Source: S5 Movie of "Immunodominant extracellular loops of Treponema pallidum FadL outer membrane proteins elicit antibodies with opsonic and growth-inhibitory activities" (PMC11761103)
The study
The authors display single extracellular loops of outer membrane proteins of the syphilis spirochete Treponema pallidum subsp. pallidum on a thioredoxin scaffold (PfTrx), immunise rabbits and mice with them, and test what the resulting antibodies do to the spirochetes, with macrophages and in culture without macrophages.

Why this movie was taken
It belongs to the culture tests. Freshly harvested spirochetes (Nichols strain, wild type) were added to wells of cottontail rabbit epithelial cells (Sf1Ep) in TpCM-2 medium at low oxygen and kept for seven days with 10% heat-inactivated rabbit antiserum against loop 4 of the outer membrane protein BamA. Other movies show other sera, including normal rabbit serum. Samples were then viewed by darkfield microscopy: no stain or fluorescent marker, and anything that scatters light looks bright on a dark background. Single panel, grey scale. The sample fraction filmed (supernatant or cell-associated), frame interval and scale are not stated; no clock or scale bar is visible.

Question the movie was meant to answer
What is the state of the spirochetes after seven days with this antiserum, in appearance and movement, and what else is in the field?

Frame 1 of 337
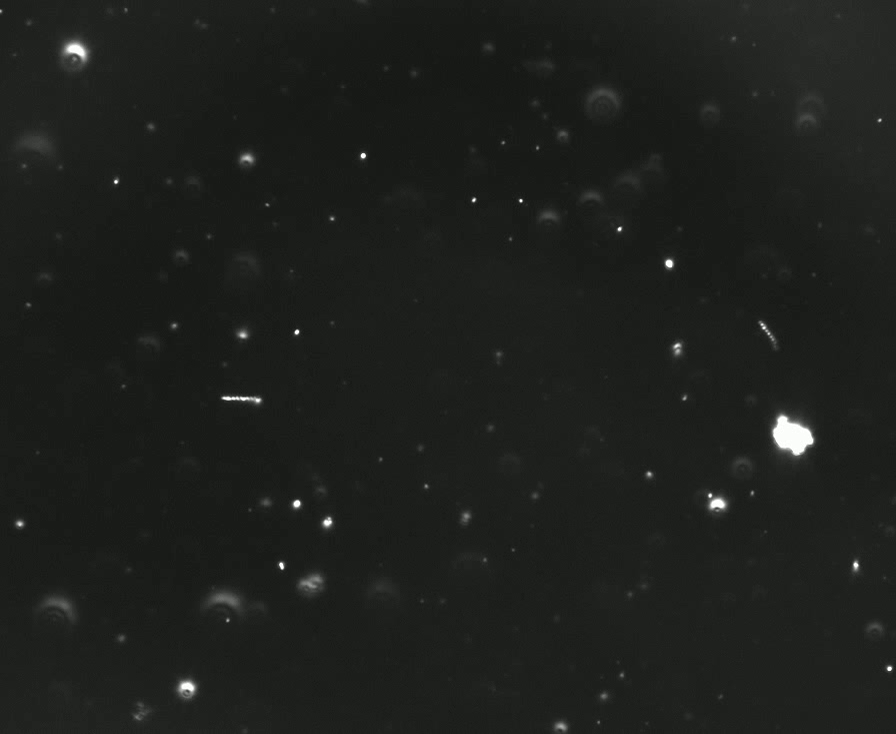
Treponema pallidum is a thin, helical spirochete that swims by rotating flagella housed in its periplasm, between the peptidoglycan-covered cell cylinder and a fragile outer membrane. Turning against the cell body, these motors normally make it spin, flex and bore forward. The outer membrane holds few exposed proteins; one is BamA, the barrel at the core of the machine that folds and inserts other outer membrane proteins. In culture, the spirochetes depend on Sf1Ep cells to multiply. Here, antibodies against BamA loop 4 have had seven days to act from outside, and with heat-inactivated serum and no macrophages, complement and phagocytosis should contribute little. The test is whether antibody binding alone harms the bacterium, perhaps by disturbing BamA or the membrane.

At this moment only two spirochetes are clearly recognisable, lying apart. Both keep a regular row of bright beads, the turns of the helix scattering light, so their gross coiling survives. One is nearly straight; the other curves slightly and fades at one end, probably tilting out of focus. The many dots and rings around them are probably vesicles, cell debris and out-of-focus particles, and the large saturated clump could be host-cell material or aggregated spirochetes. A single frame cannot show motility, viability or antibody binding, and the low count needs the normal-serum comparison.

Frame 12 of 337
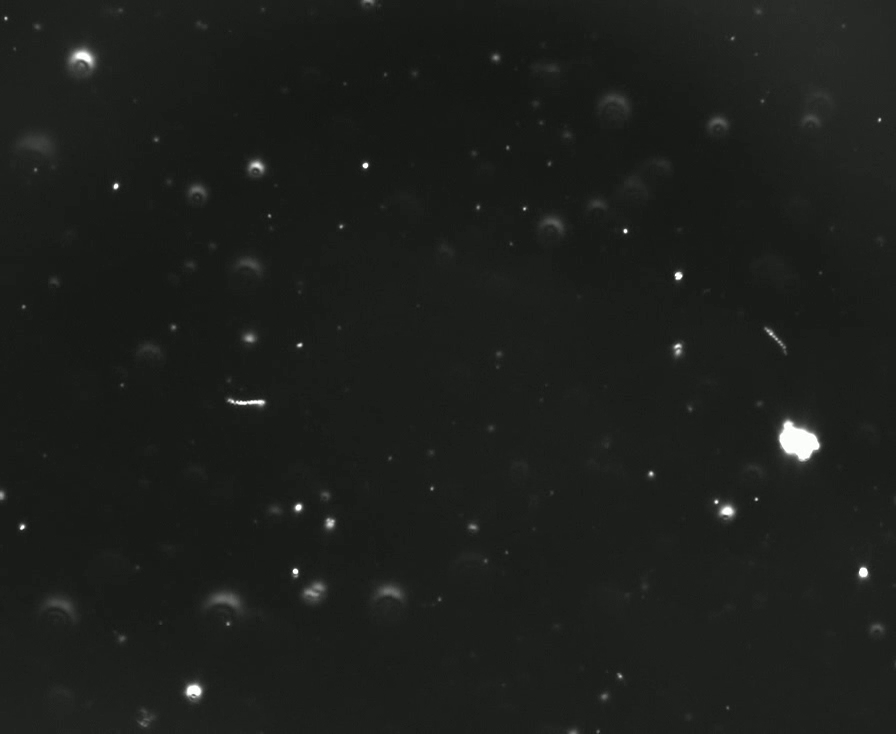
Neither spirochete swims away under its own power in this interval. Both shift by about the same small amount and in the same direction as the large clump and many loose particles, while a few specks, probably stuck to the glass, stay put, so the fluid is carrying them. This says little about viability, because T. pallidum in thin liquid often spins and flexes without making headway; its flagellar motors gain traction mainly in viscous or gel-like surroundings.

Shape and attitude are more informative. The straighter cell now bows slightly, and the one near the clump has turned a little, with its faded end easier to see, which supports the earlier idea of tilt. Weak flagellar rotation could flex or roll the cells this way, but so could Brownian tumbling of a passive, slightly curved helix. Both cells keep their coils and neither shows obvious blebbing, so any membrane damage by the antibodies is not visible at this resolution.

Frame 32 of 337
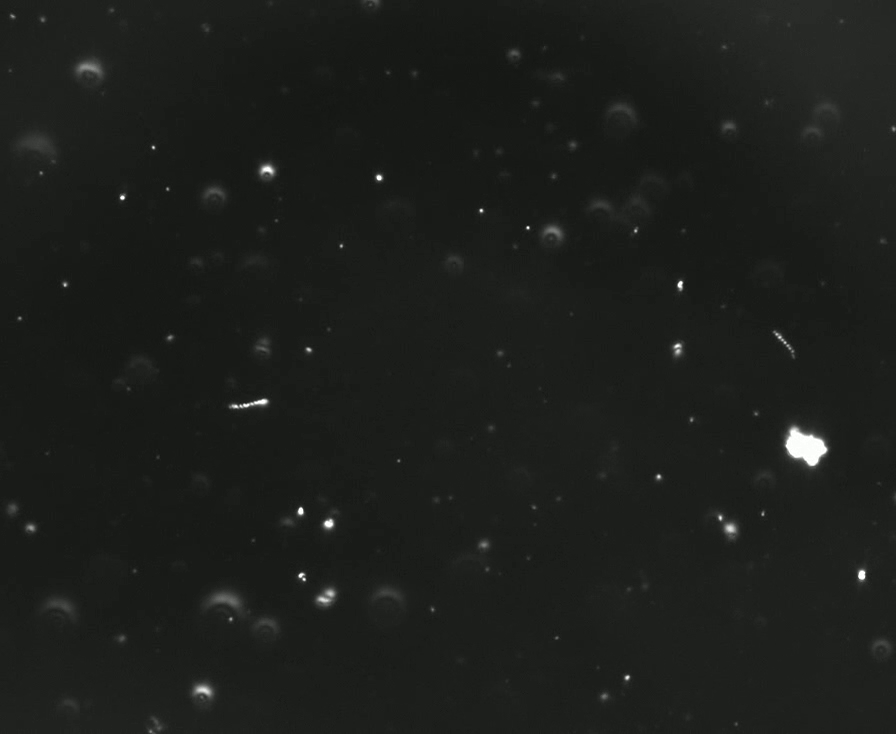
The spirochetes still show no sustained swimming. The cell beside the clump keeps almost the same heading and drifts along with the clump, as expected of a cell carried by the fluid. The other turns by roughly ten degrees early in the interval, then holds its new angle while its slight bow relaxes. It also drifts less than many nearby particles, perhaps because it lies close to the glass, where flow is slower, or is lightly attached there.

A single small turn without repeated bending fits Brownian rotation of a stiff helix, although a brief weak flagellar push could do the same. Spirochetes kept in normal rabbit serum, in another movie of this study, kink and straighten again within about six frames, so motor-driven bending of that kind would be visible at this sampling; neither cell here does it. Slow spinning of a nearly straight cell in place could still go unnoticed.

The evenly spaced beads on the cell near the clump are sharper now, so its cell cylinder and periplasmic flagella probably still hold the helical form. Retained coiling does not prove that the cell is alive or its outer membrane intact.

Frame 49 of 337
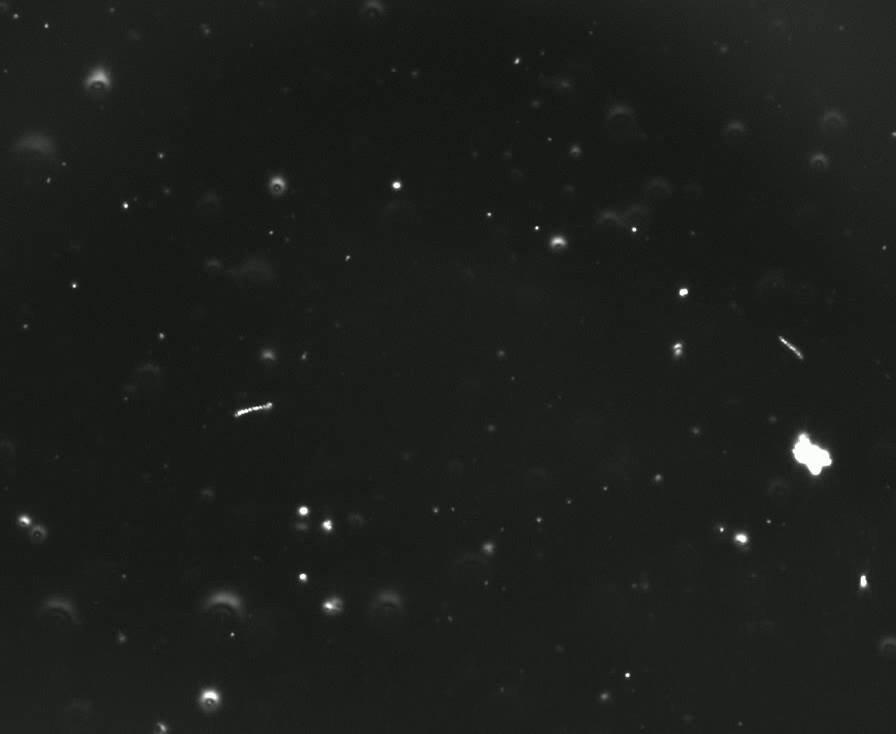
Both spirochetes still travel with the fluid and neither swims, but the one beside the clump now rocks. It swings several degrees one way, then back past its starting angle, with most of the return at the end of the interval. A weak flagellar push could cause this, yet so could Brownian rotation, which also reverses at random. There is no repeated bending or spinning to favour the motors, and even the much larger clump turns by more than 10 degrees, so passive rotation is substantial here.

As this cell swings back, its beads merge into a nearly continuous line. The turns of the helix have probably been smeared by motion or by a change in roll or focus rather than lost, since they were distinct just before.

The other spirochete turns slightly and shows more even beads along its length, so its coiling persists. It now drifts about as far as the clump, which weakens my earlier suggestion that it was attached to the glass.

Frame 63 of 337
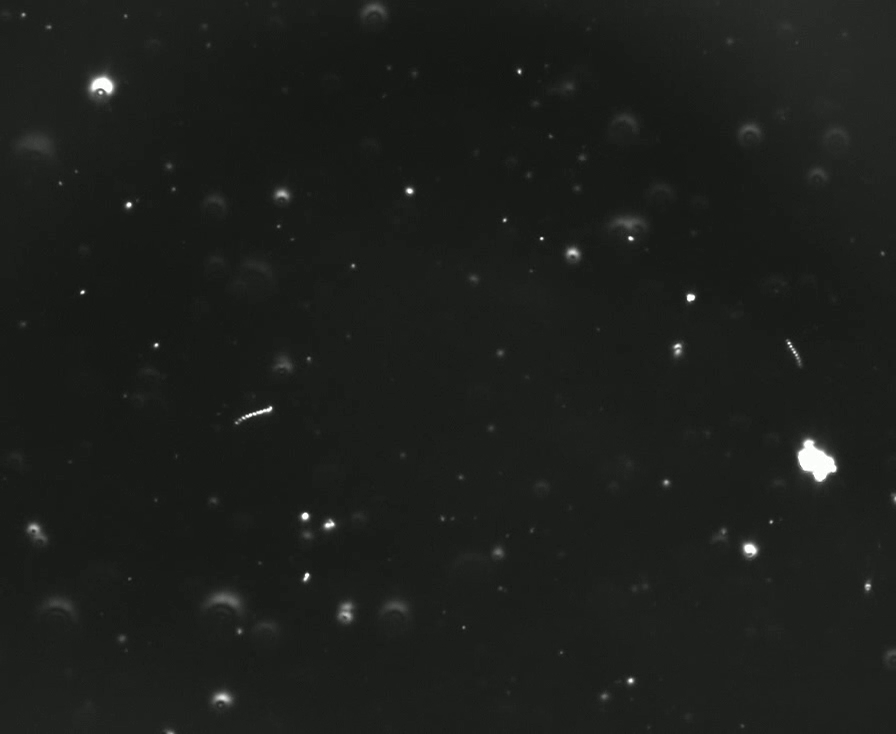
The spirochete beside the clump makes its largest turn so far, about 20 degrees, yet gains no ground beyond the shared drift. It turns at first, wavers partly back, then keeps turning one way through the end of the interval. Such an uneven course is expected of a helix turned by Brownian motion and flow, and the cell shows no repeated bending wave. The clump barely turns, but this does not point to flagellar power, since a body that large resists rotation far more than a thin bacterium.

This cell's distinct beads return early in the interval, supporting the view that the coils had only been smeared or defocused. Its helix is therefore still present, with one end dimmer, probably through tilt.

The other spirochete turns several degrees and bows again, one end fading. It could be flexing weakly, or rolling and tilting so that a fixed curve shows differently. Neither cell visibly blebs or breaks, leaving viability and membrane integrity unresolved.

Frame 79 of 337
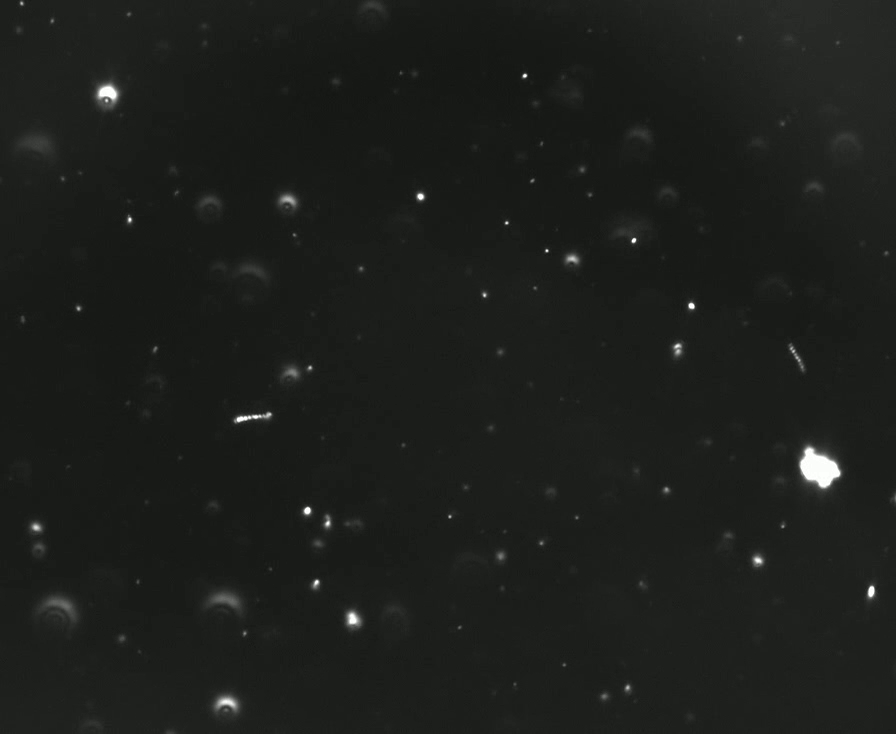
Both spirochetes lose much of their bow while remaining coiled, and neither swims. The cell far from the clump turns by a little over ten degrees, mostly early on, and straightens as it does so. The one beside the clump straightens at almost constant heading, and its beads become short slanted strokes along nearly the whole length, probably successive helix turns lying more evenly in focus. A stiff, slightly bent cell rolling about its long axis would show less curvature in this way, so real relaxation or weak flagellar flexing need not be invoked, though neither is excluded. No repeated wave favours the motors.

The clump now also turns by several degrees, so bodies with no obvious means of movement rotate here too.

The far spirochete again lags behind the clump, but specks near it also hardly follow the common drift, so uneven flow or Brownian motion may explain this without attachment to glass. Bead spacing looks unchanged, with no visible blebbing; viability remains open.

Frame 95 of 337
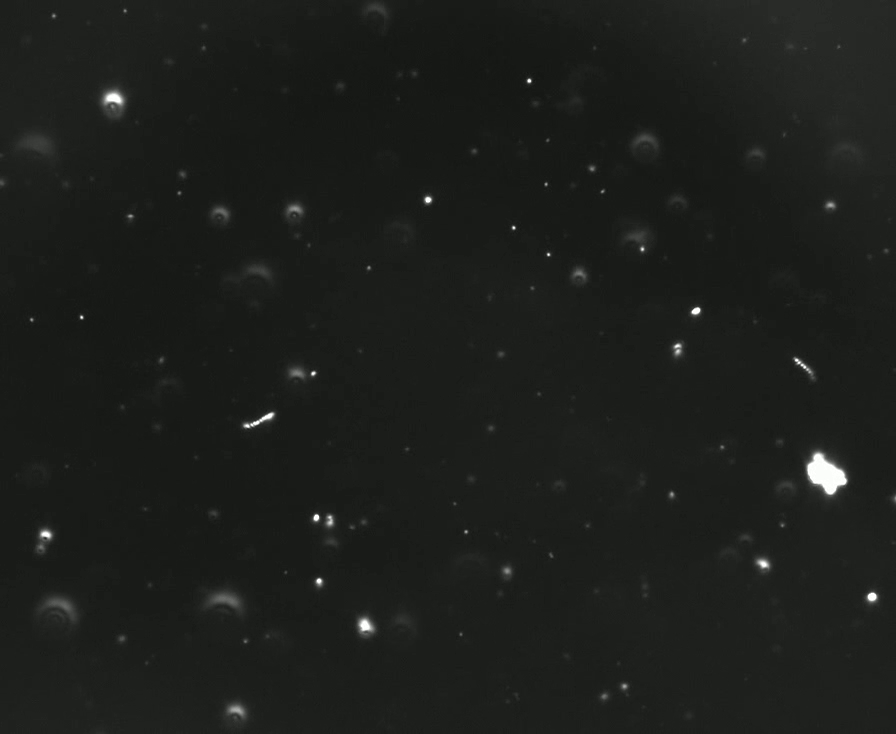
Both spirochetes turn again without swimming, and much smaller inert-looking particles now tumble beside them, which strengthens the case for passive rotation. The cell beside the clump turns several degrees early, holds that heading through most of the interval, then turns again at the end, roughly 15 degrees in all. The far cell turns by a similar amount, more gradually. Meanwhile an elongated bright particle below the clump changes its tilt and finally looks round, probably as it comes end-on, so Brownian rotation and flow suffice here. They do not rule out weak flagellar activity.

The far cell bows briefly and then looks slightly bent, its beads partly merged. A rolling or tilting curved helix would look like this, as would weak flexing, but no bending wave travels along it. The cell beside the clump keeps evenly spaced beads, with one end dimming.

Both cells remain coiled without visible blebs; the far cell now keeps pace with the common drift, further weakening the idea of attachment to the glass.

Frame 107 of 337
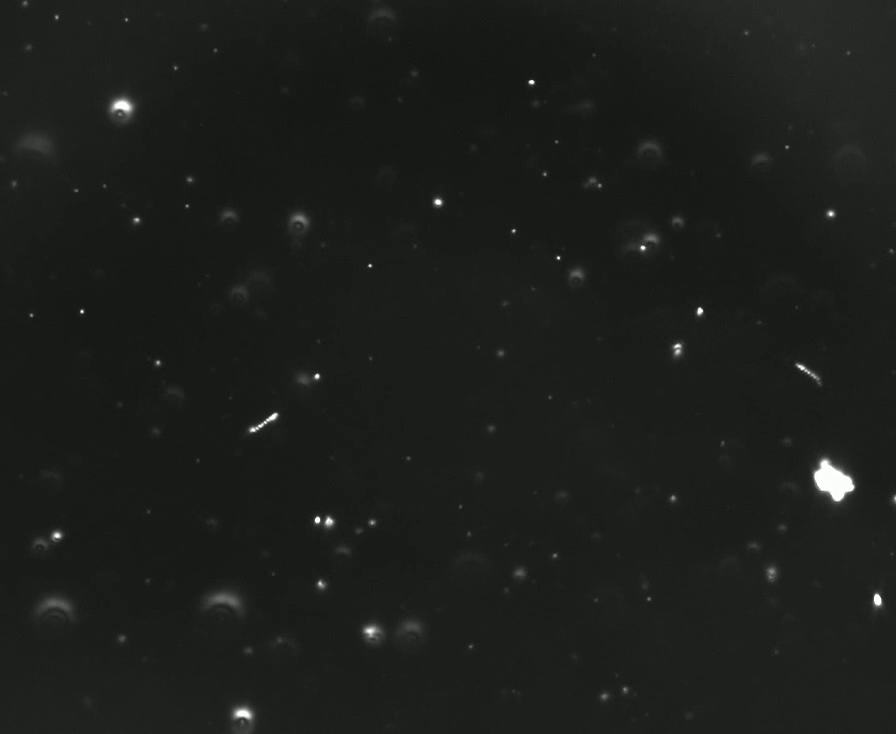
Both spirochetes keep reorienting without swimming. The one beside the clump rocks back and forth by several degrees, ending less than ten degrees from where it began, while the far cell turns by a similar amount, mostly mid-interval, and straightens. Both drift the same way as the clump, though somewhat less far. Reversing, irregular turns suit Brownian rotation, with weak flagellar pushes still possible; neither cell sends a travelling bend along its body.

The particle below the clump that had become round is oblong again almost at once, which supports my reading that it was seen end-on, and shows how readily inert-looking bodies of this size rotate here.

The far cell's bow has gone and its beads again form a straight row, so the earlier bend probably reflected roll or tilt of a fixed curve, or slight flexing, rather than lasting deformation. The other cell's beads blur together at its brighter end, probably through focus or tilt. Neither cell visibly blebs or breaks; viability remains unresolved.

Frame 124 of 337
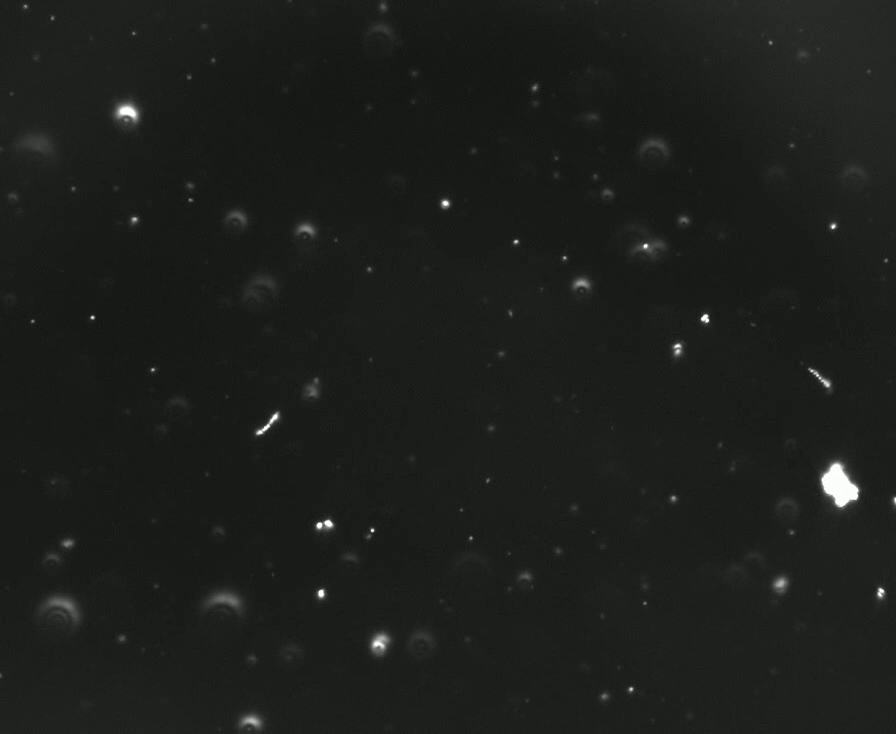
Neither spirochete swims here. Each turns or tilts while the clump itself rotates by roughly 15 degrees, again fitting passive rotation. The far cell turns by about 15 degrees early, then largely holds that heading and takes on a slight S-shape. The shape lasts without a bend travelling along the body, so it could be a fixed curve rolled into a new view or a weak, non-propagating flex.

The cell beside the clump turns by only several degrees, but its brighter end switches from one pole to the other, probably as it see-saws through the focal plane. Its sharp beads appear to move further than the clump; fading of the trailing end could account for much of this, so it is not evidence of propulsion.

The tumbling particle below the clump now resolves into two lobes, so it is probably a doublet. Another particle resolves into about three lobes, suggesting some debris is aggregated. Both spirochetes remain coiled without visible blebs; viability stays open.

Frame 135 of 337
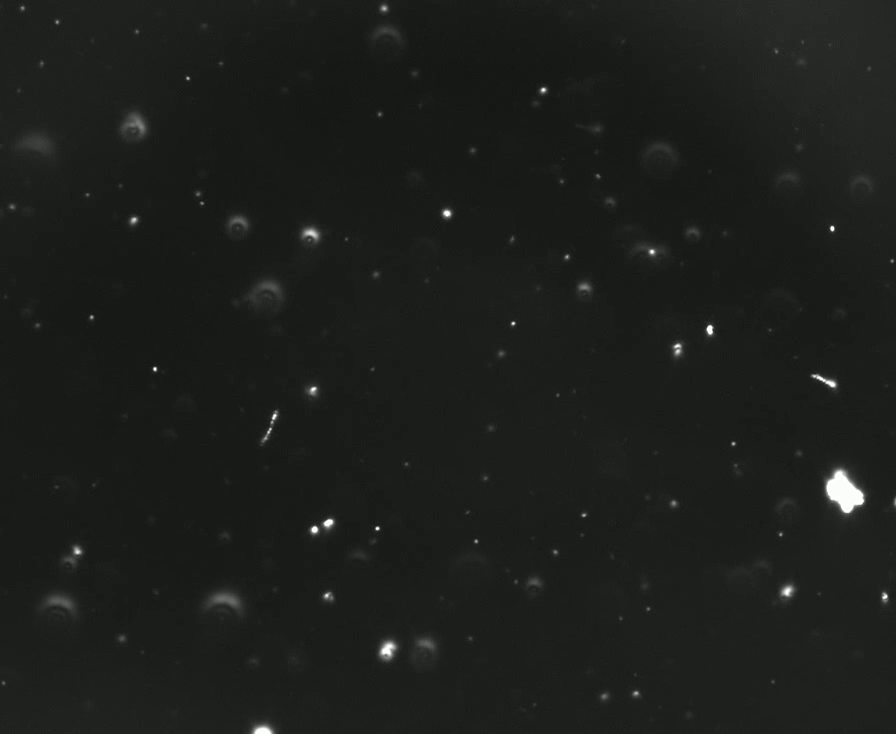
Both spirochetes turn by about 20 degrees and neither swims. The cell beside the clump makes most of its turn in one quick early step and then roughly holds its heading. The far cell turns more gradually, with a larger share near the end. They turn in the same sense but at different times, so one shear flow sweeping both at once is a poor explanation. Independent Brownian rotation on top of the drift fits better, and a brief flagellar push could still explain the early step. No bend travels along either cell afterward to show that the motors are working.

The far cell loses its slight S-shape and ends nearly straight, with separate beads. The S was therefore not a lasting deformation: either the helix rolled to show a different profile, or a weak flex relaxed. The other cell's beads merge and one end looks thicker, probably through tilt or focus, since similar blurring reversed before. A thickened end alone is not evidence of a membrane bleb. Viability remains unresolved.

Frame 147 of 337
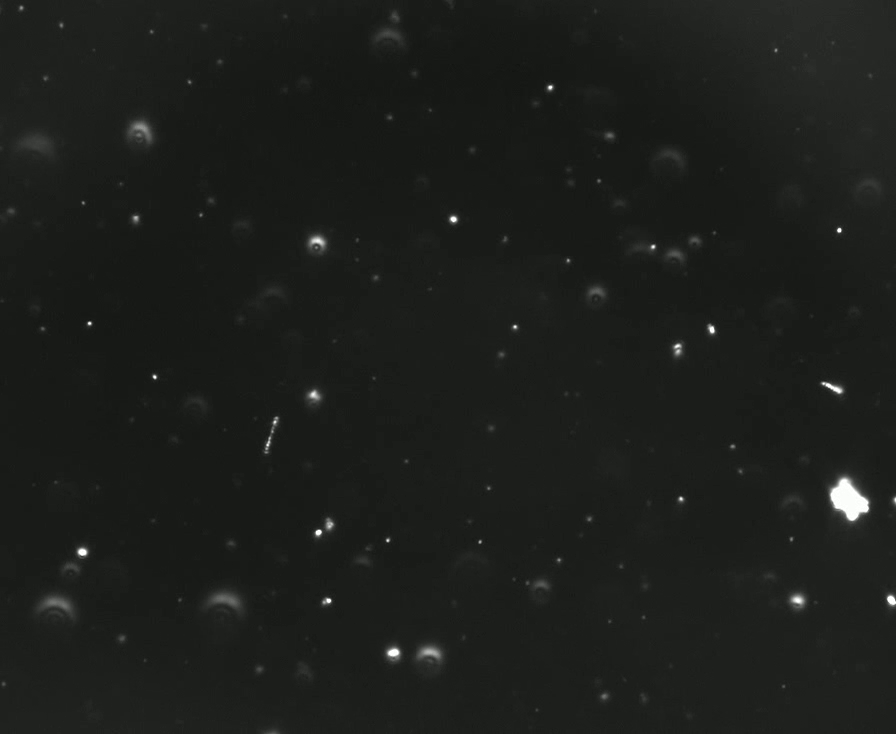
Both spirochetes keep drifting with the fluid and turn a little, without swimming. The one beside the clump rocks: it turns a few degrees one way, then back by roughly ten, and ends close to its starting heading. Its image also shortens slightly, and its thicker end swells and slims again, as expected if a rigid helix is see-sawing through the focal plane. That reversal makes a membrane bleb at this end less likely. Random reversals still suit Brownian motion, though weak flagellar pushes could do the same.

The far cell turns less than ten degrees, mainly early, and ends nearly straight with evenly spaced beads, so its helix persists after seven days in antiserum.

Between the two cells, a small particle changes from compact to several-lobed and back with little net drift, while a doublet beside it keeps its shape and place. The doublet is probably stuck to the glass. The lobed particle is not: it has drifted with the fluid since the start and still jiggles from frame to frame, so its pause is probably a chance cancelling of drift by Brownian motion. Viability remains unresolved.

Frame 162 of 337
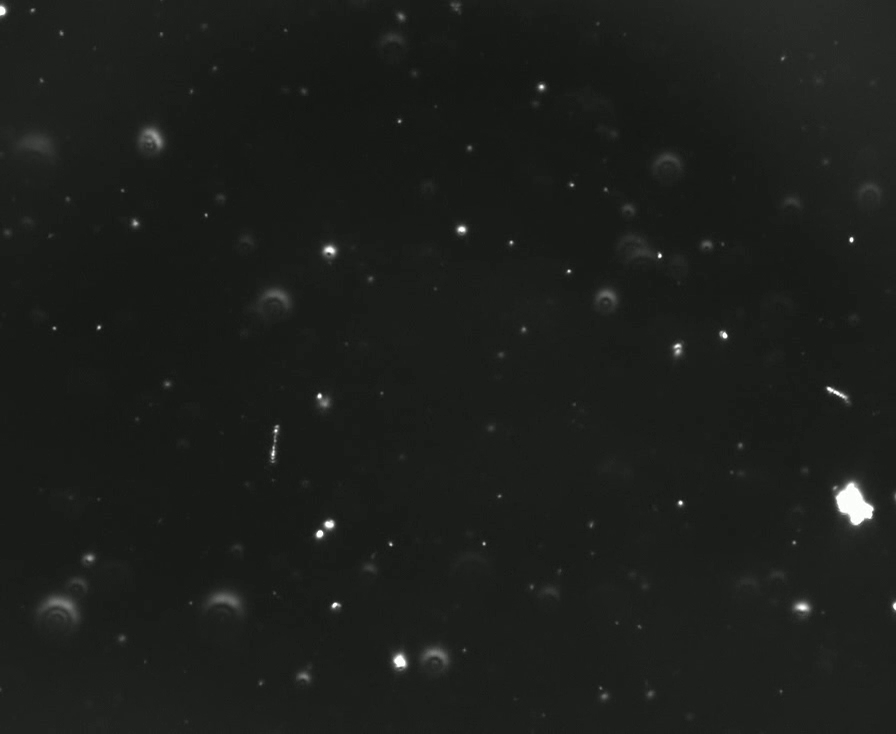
Both spirochetes keep drifting and reorienting without swimming, and their turns are again out of step. The cell beside the clump swings by about 15-20 degrees early, then slowly turns back most of the way. The far cell holds its angle at first and makes nearly all of its roughly 10-degree turn late. Independent, partly reversing turns still suit Brownian rotation, with weak flagellar pushes not excluded. No bend travels along either body.

As the near cell swings, its thick, bright end thins and dims, and evenly spaced beads return along most of its length. The coils were therefore intact beneath the blur, and the thickening was probably tilt or defocus rather than a bleb. The far cell also stays straight and beaded. Fine membrane damage and viability remain unresolved.

The lobed particle between the cells now drifts steadily, further than the clump, while the neighbouring doublet stays fixed. It moves freely and tumbles passively like the other debris.

